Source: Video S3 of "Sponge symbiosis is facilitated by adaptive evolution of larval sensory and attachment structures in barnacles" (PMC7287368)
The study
The authors collected sponge barnacles and their host sponges by scuba diving, reared the larvae in culture to the cyprid (the settlement-stage larva, common to all barnacles), and offered them host sponge. They compared larval antennules, sponge surfaces and a molecular phylogeny, and followed settlement and metamorphosis in two species.

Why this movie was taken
It is the record for one of those two species, Membranobalanus brachialis, named on screen; a separate movie covers the other, Euacasta dofleini. It shows live larval material on the surface of a living sponge, in a single magnified colour view. No fluorescent marker or treatment is described; colours are natural. A label in the first frame points to an antennule, one of the paired appendages cyprids use to walk, sense and attach. On-screen text accompanies some footage. Frame interval, playback speed and scale are not given, and there is no running clock in the frames seen.

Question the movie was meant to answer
How does a cyprid of this species behave on its host sponge, and how and where, relative to the sponge surface, does it settle and change into a juvenile?

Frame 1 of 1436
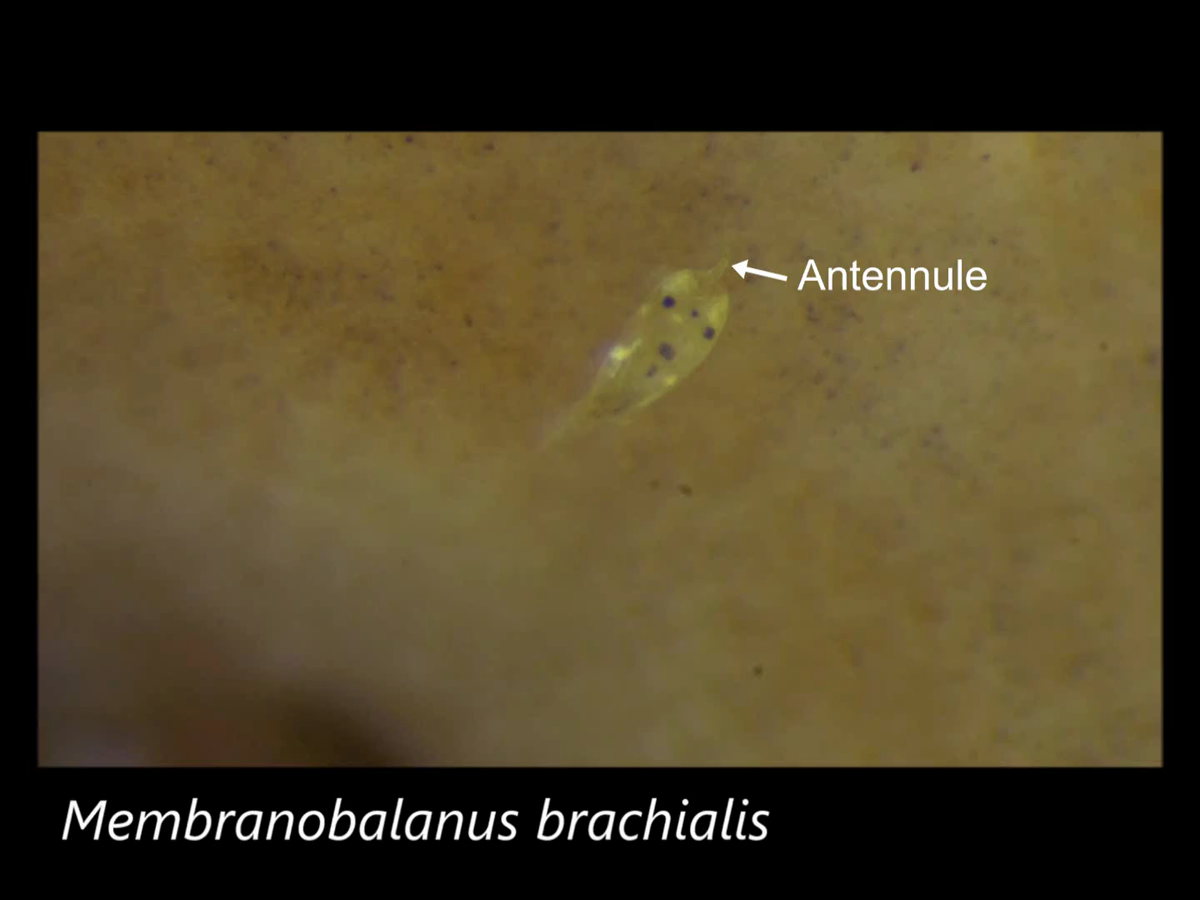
A cyprid of *Membranobalanus brachialis* is on the surface of its living host sponge, at the stage when a barnacle larva must choose a permanent site. Cyprids do not feed; they live on reserves stored as a nauplius, so the search is time-limited. In other barnacles, the paired antennules walk the larva over a surface, holding on with temporary adhesive while sensory setae test its chemistry and texture, and later deliver the permanent cement. Six pairs of thoracic limbs, folded inside the carapace, power swimming.

A sponge is an unusual substrate: a soft, living skin over canals and skeleton that can regrow over settlers. The experiment therefore asks whether this larva attaches on the surface or gets into the tissue, and where it becomes a juvenile.

Here the cyprid still has its larval form, with an intact, translucent, spindle-shaped carapace narrowing toward the rear. One antennule reaches from the broader front end, so it is probably exploring, though a still frame cannot show walking or attachment. Two of the dark spots near the front are probably the compound eyes, and the others pigment spots. The whole body outline is visible against the sponge, with no sign yet of penetration or metamorphosis.

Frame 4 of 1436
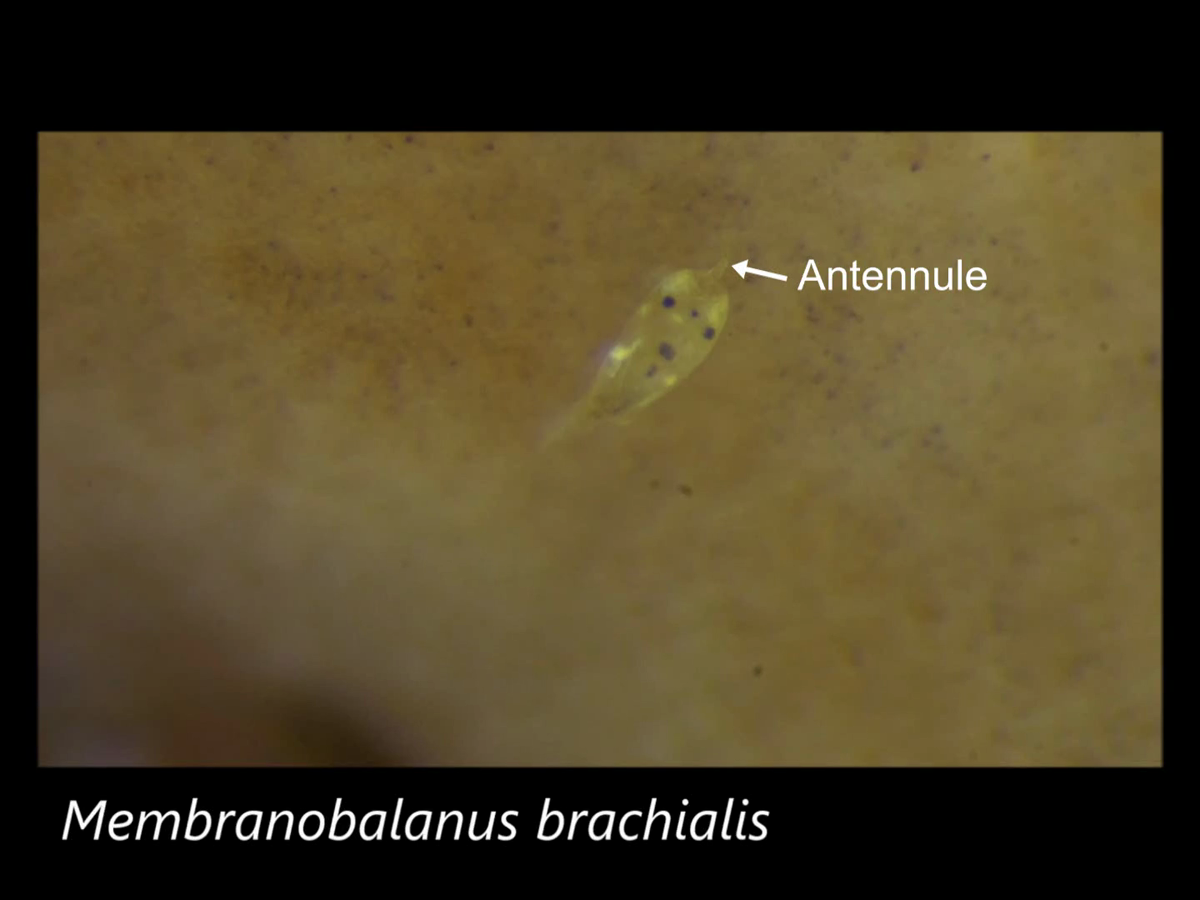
The cyprid's behaviour cannot be read here, because the opening shot appears to be one picture held still for the label: the larva, its extended antennule, its pigmented spots and the sponge skin are all exactly unchanged. The stillness is therefore neither a pause in exploration nor a sign of a firm hold.

What the view does show is posture. The larva lies outside the sponge with its carapace intact and one antennule reaching forward, as expected of a larva that could be exploring. In other barnacles, walking cyprids keep an antennule in contact between steps, held by temporary adhesive, so an extended antennule by itself does not mean that cement has been released. Settlement has not been shown, and nothing can be said about any reaction of the sponge.

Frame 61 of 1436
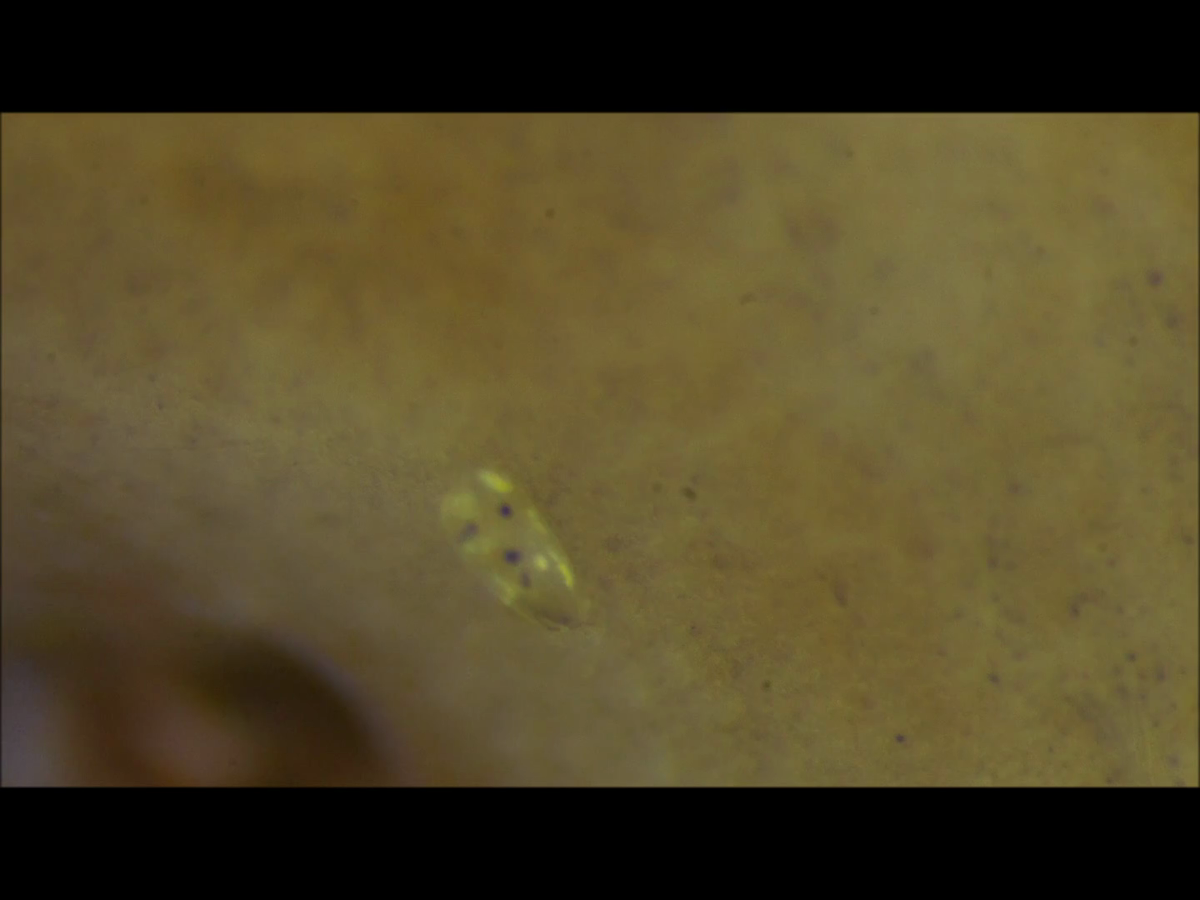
The cyprid is still searching and has not cemented itself. After a cut of unknown length, and allowing for a small shift of the view, it lies about two body lengths from its earlier place on the sponge skin. It has also turned by roughly a right angle, as the paired eyes and blunt front show, so its path probably included at least one change of heading.

This displacement fits antennular walking, in which temporary adhesive is made and broken at each step while the setae sample the surface. A short swim or slide cannot be excluded, because the move itself was not shown and the antennules are not resolved now.

The larva is now nearer a dark opening in the sponge. It could be an osculum, the sponge's water outlet, or the aperture of an animal already living in the tissue, since adult sponge barnacles reach the water through such holes. Whether flow or chemistry drew the larva there is unknown. More of the opening is in view because the view has shifted, so it has not visibly widened.

The whole carapace remains outside the sponge, with no visible penetration.

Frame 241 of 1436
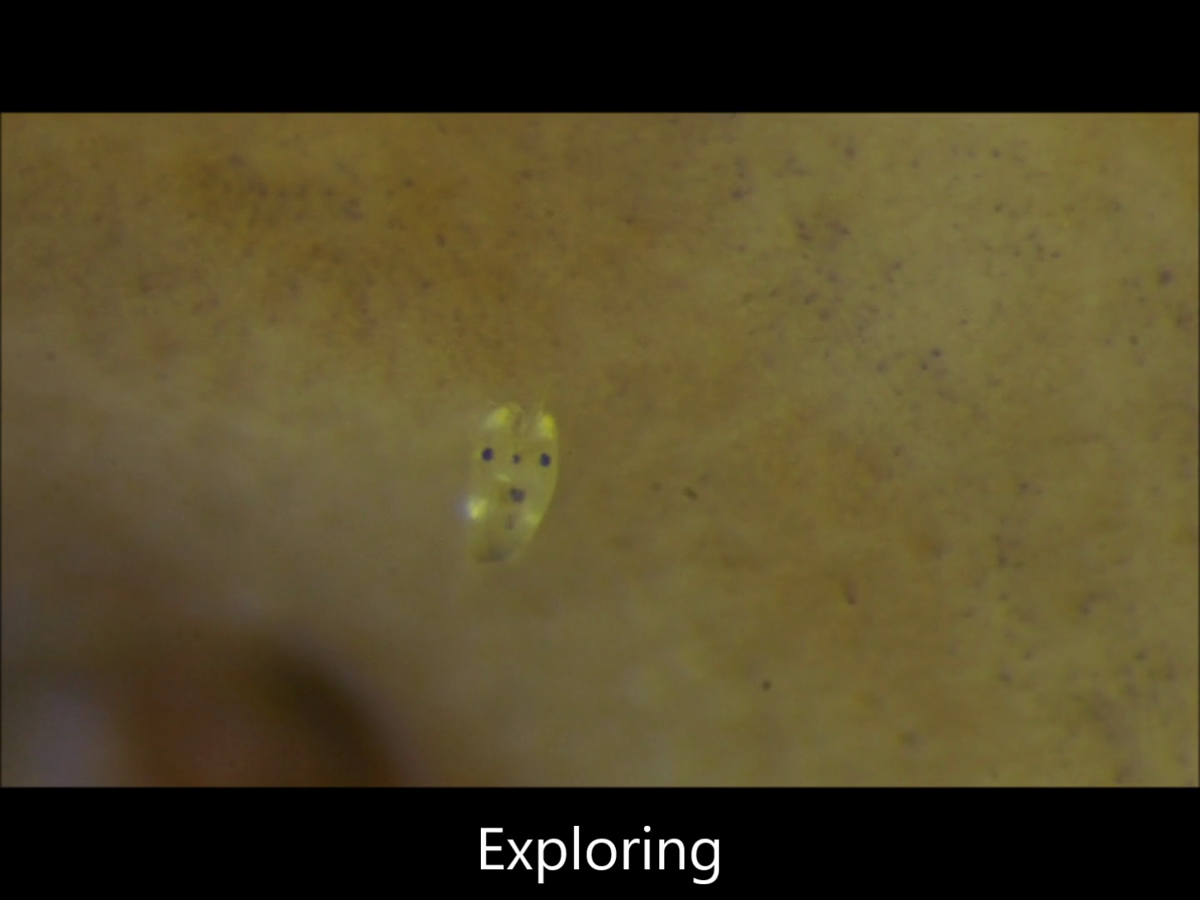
The cyprid is inspecting one small patch of sponge, swivelling and stepping rather than travelling. It first turned about 45 degrees, with a brief shift backward, then kept its new heading and moved forward about half a body length net. A small step forward was taken back, and nearly all of the advance then came in one quick bout; afterwards it barely moved.

Thin antennules reached ahead of the carapace during several pauses, which strengthens the case for walking and agrees with the authors' "Exploring" caption. Each forward pull is probably made by flexing an antennule held by temporary adhesive while the other reaches ahead, though alternate footholds are not resolved. In other barnacles, such short steps and frequent turns mark close inspection, as setae sample surface cues.

The larva now lies slightly farther from the dark opening, so its earlier approach does not show attraction. The small spot between its compound eyes is probably the nauplius eye. Its carapace remains outside the sponge, without visible penetration.

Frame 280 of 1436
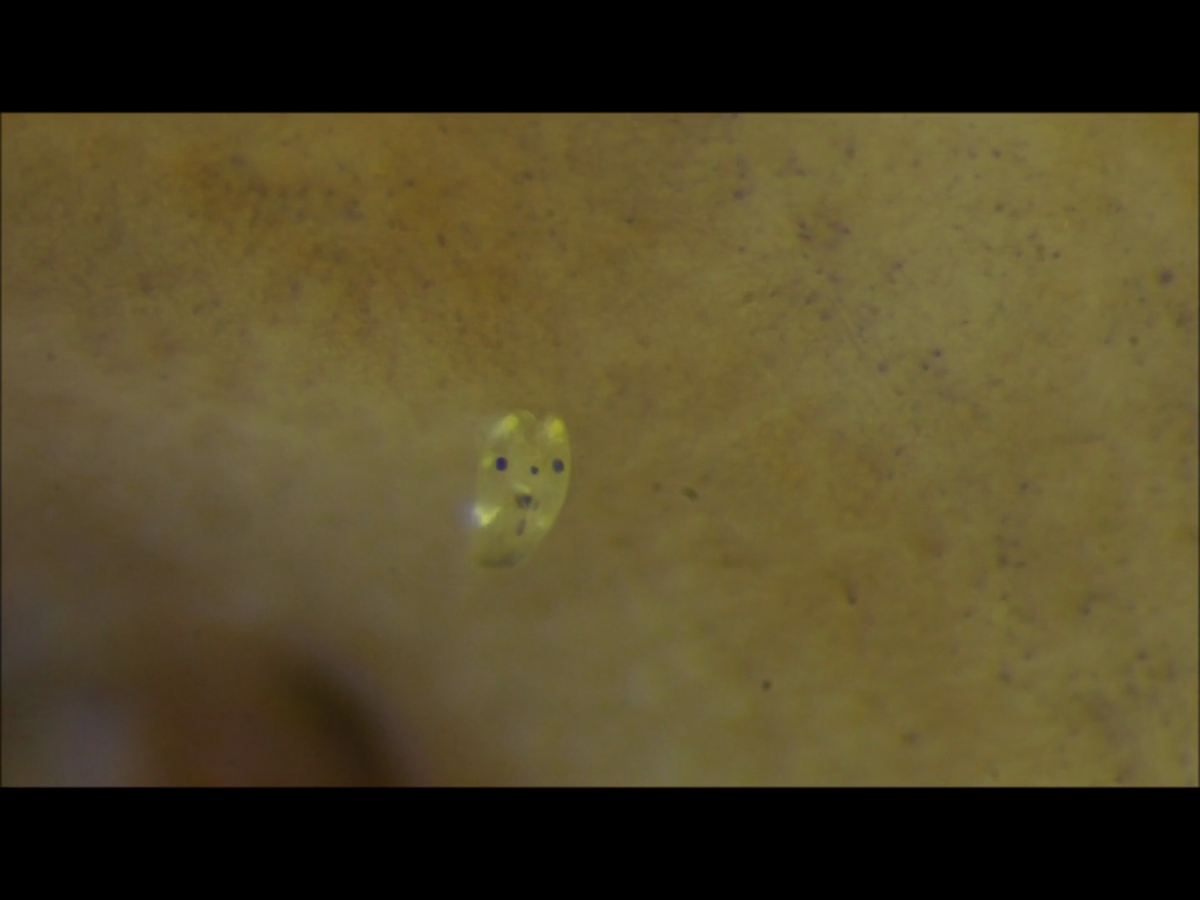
The cyprid is still examining the same small patch, now by shifting its body over it rather than walking on. It first pivoted a few degrees almost in place, then swung back and moved sideways and slightly rearward, by about a tenth of its body length. As it did so, the median pigment spot (the presumed nauplius eye) moved off the midpoint between the compound eyes. This probably means that the larva rolled slightly on its long axis, though movement of the body inside the carapace could look the same.

Pivoting and tilting over such a small area fits a larva anchored by one or both antennules, which probably still hold by reversible adhesive. Fine antennular outlines are visible in front early on and harder to make out at the end, so individual contacts cannot be followed. In other barnacles, such close inspection can precede either cementing or moving away. The intact carapace still lies outside the unchanged sponge surface, so neither cementing nor penetration is shown.

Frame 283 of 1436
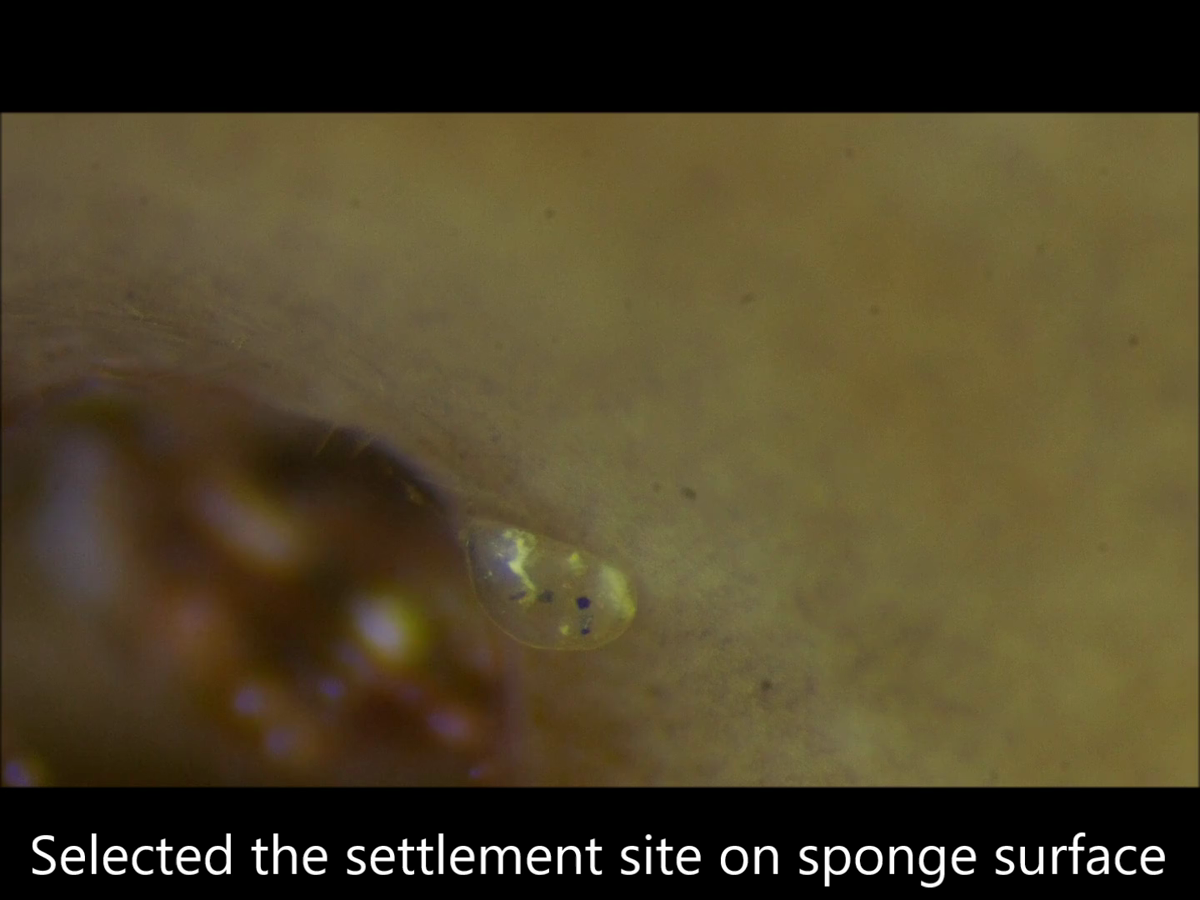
The cyprid has ended its search, according to the authors' new caption, and now lies at the rim of the dark opening. Footage is missing here and the view has shifted, but the same opening is recognisable. Allowing for that shift, the larva is about two body lengths from its last position and has turned by roughly a right angle, so it travelled back to the opening unseen.

Its eyes lie toward the end away from the opening, so its rear probably faces or overhangs the rim. The eyes now appear close together, which suggests that it has rolled onto its side, perhaps pivoting on its antennules. Neither antennular contact nor cement can be seen, and the carapace is intact and apparently outside the tissue.

Fine hair-like projections at the rim could be sponge spicules or fibres, or bristles of an animal inside the opening. More of the opening is exposed because the view has moved, so dilation is not shown. Whether flow, rim texture or chemistry favours this site is unknown.

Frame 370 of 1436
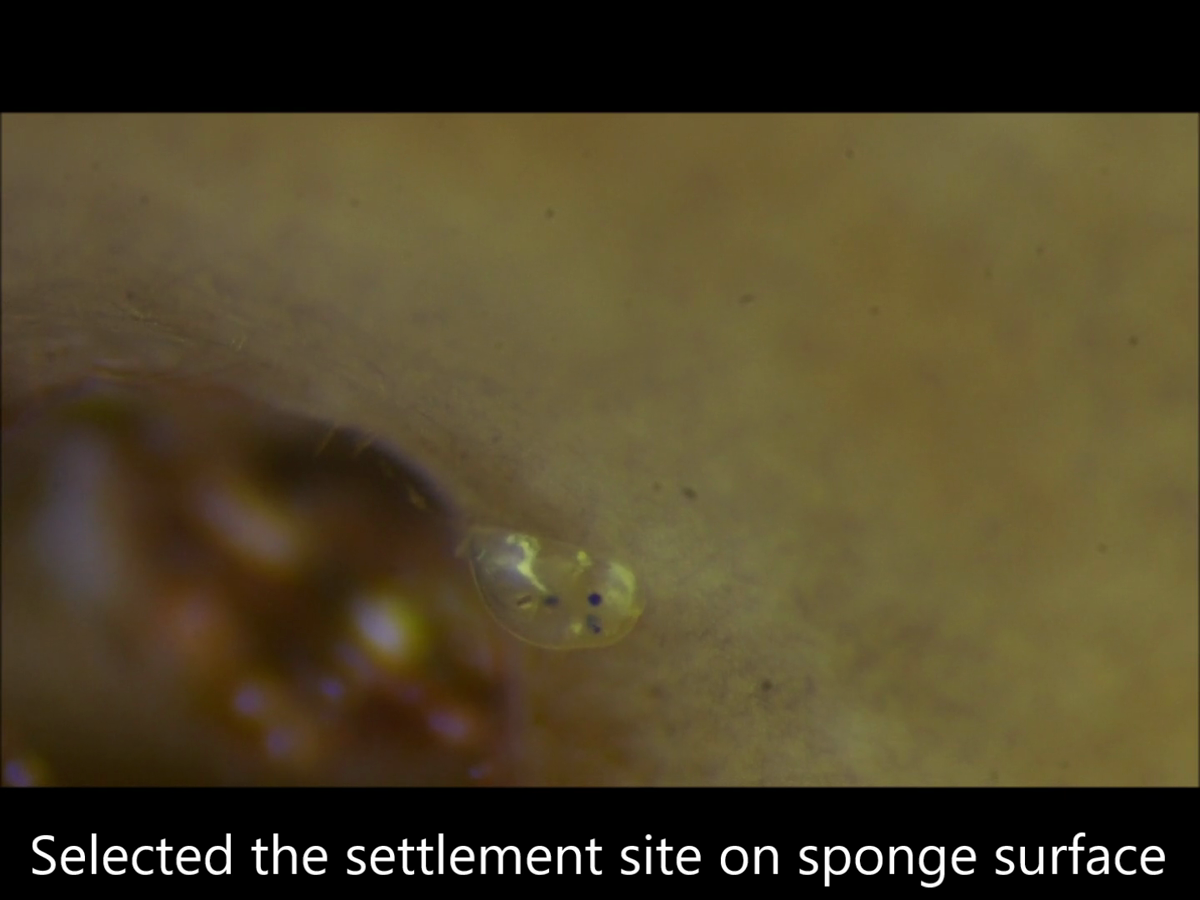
The cyprid is staying at its chosen site but still working its body there. It lay almost still at first, then rolled on its long axis and soon rolled most of the way back. During the roll its compound eyes stood farther apart and its outline became narrower, as expected if it turned partly from a side view toward a back view. This supports the earlier reading that it lies tilted on its side. By the end its front end had edged slightly away from the opening, while its rear stayed at the rim.

Rocking without leaving probably means that the antennules hold the larva beneath its front end while body muscles shift the carapace around them. In other barnacles, cyprids can make such adjustments before cementing, and fresh cement need not stop them, so the hold could be temporary or permanent.

The carapace stays intact and apparently outside the tissue. The sponge rim kept its shape throughout, so neither host contraction nor overgrowth is visible.

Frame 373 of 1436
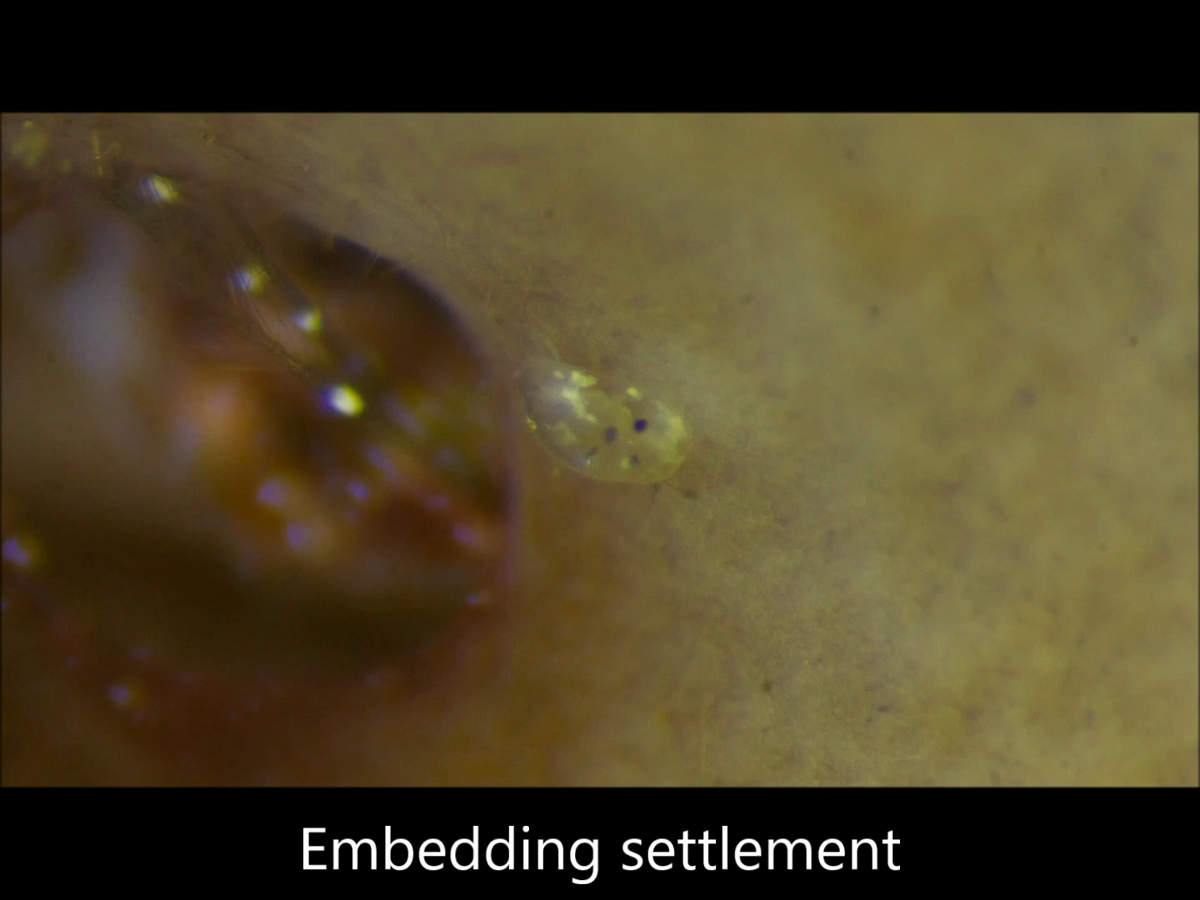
The authors' caption now reads "Embedding settlement", but the cyprid's whole carapace outline can still be made out, so any entry into the tissue has barely begun. A cut of unknown length separates this from the last view, and the field has shifted. Measured against the opening, the larva has moved only about a quarter of a body length, so it has kept its site beside the rim, with its eyed front end still pointing away.

Inside the opening, a bundle of fine parallel threads now lies across the cavity, beaded with light. It could be loose sponge tissue, or the bristled limb of an animal living in the hole.

Embedding probably begins beneath the front end, where antennules could pierce or grip the soft skin, but they are hidden. The carapace edge looks fainter against the sponge, which could mean early sinking or only changed focus and lighting.

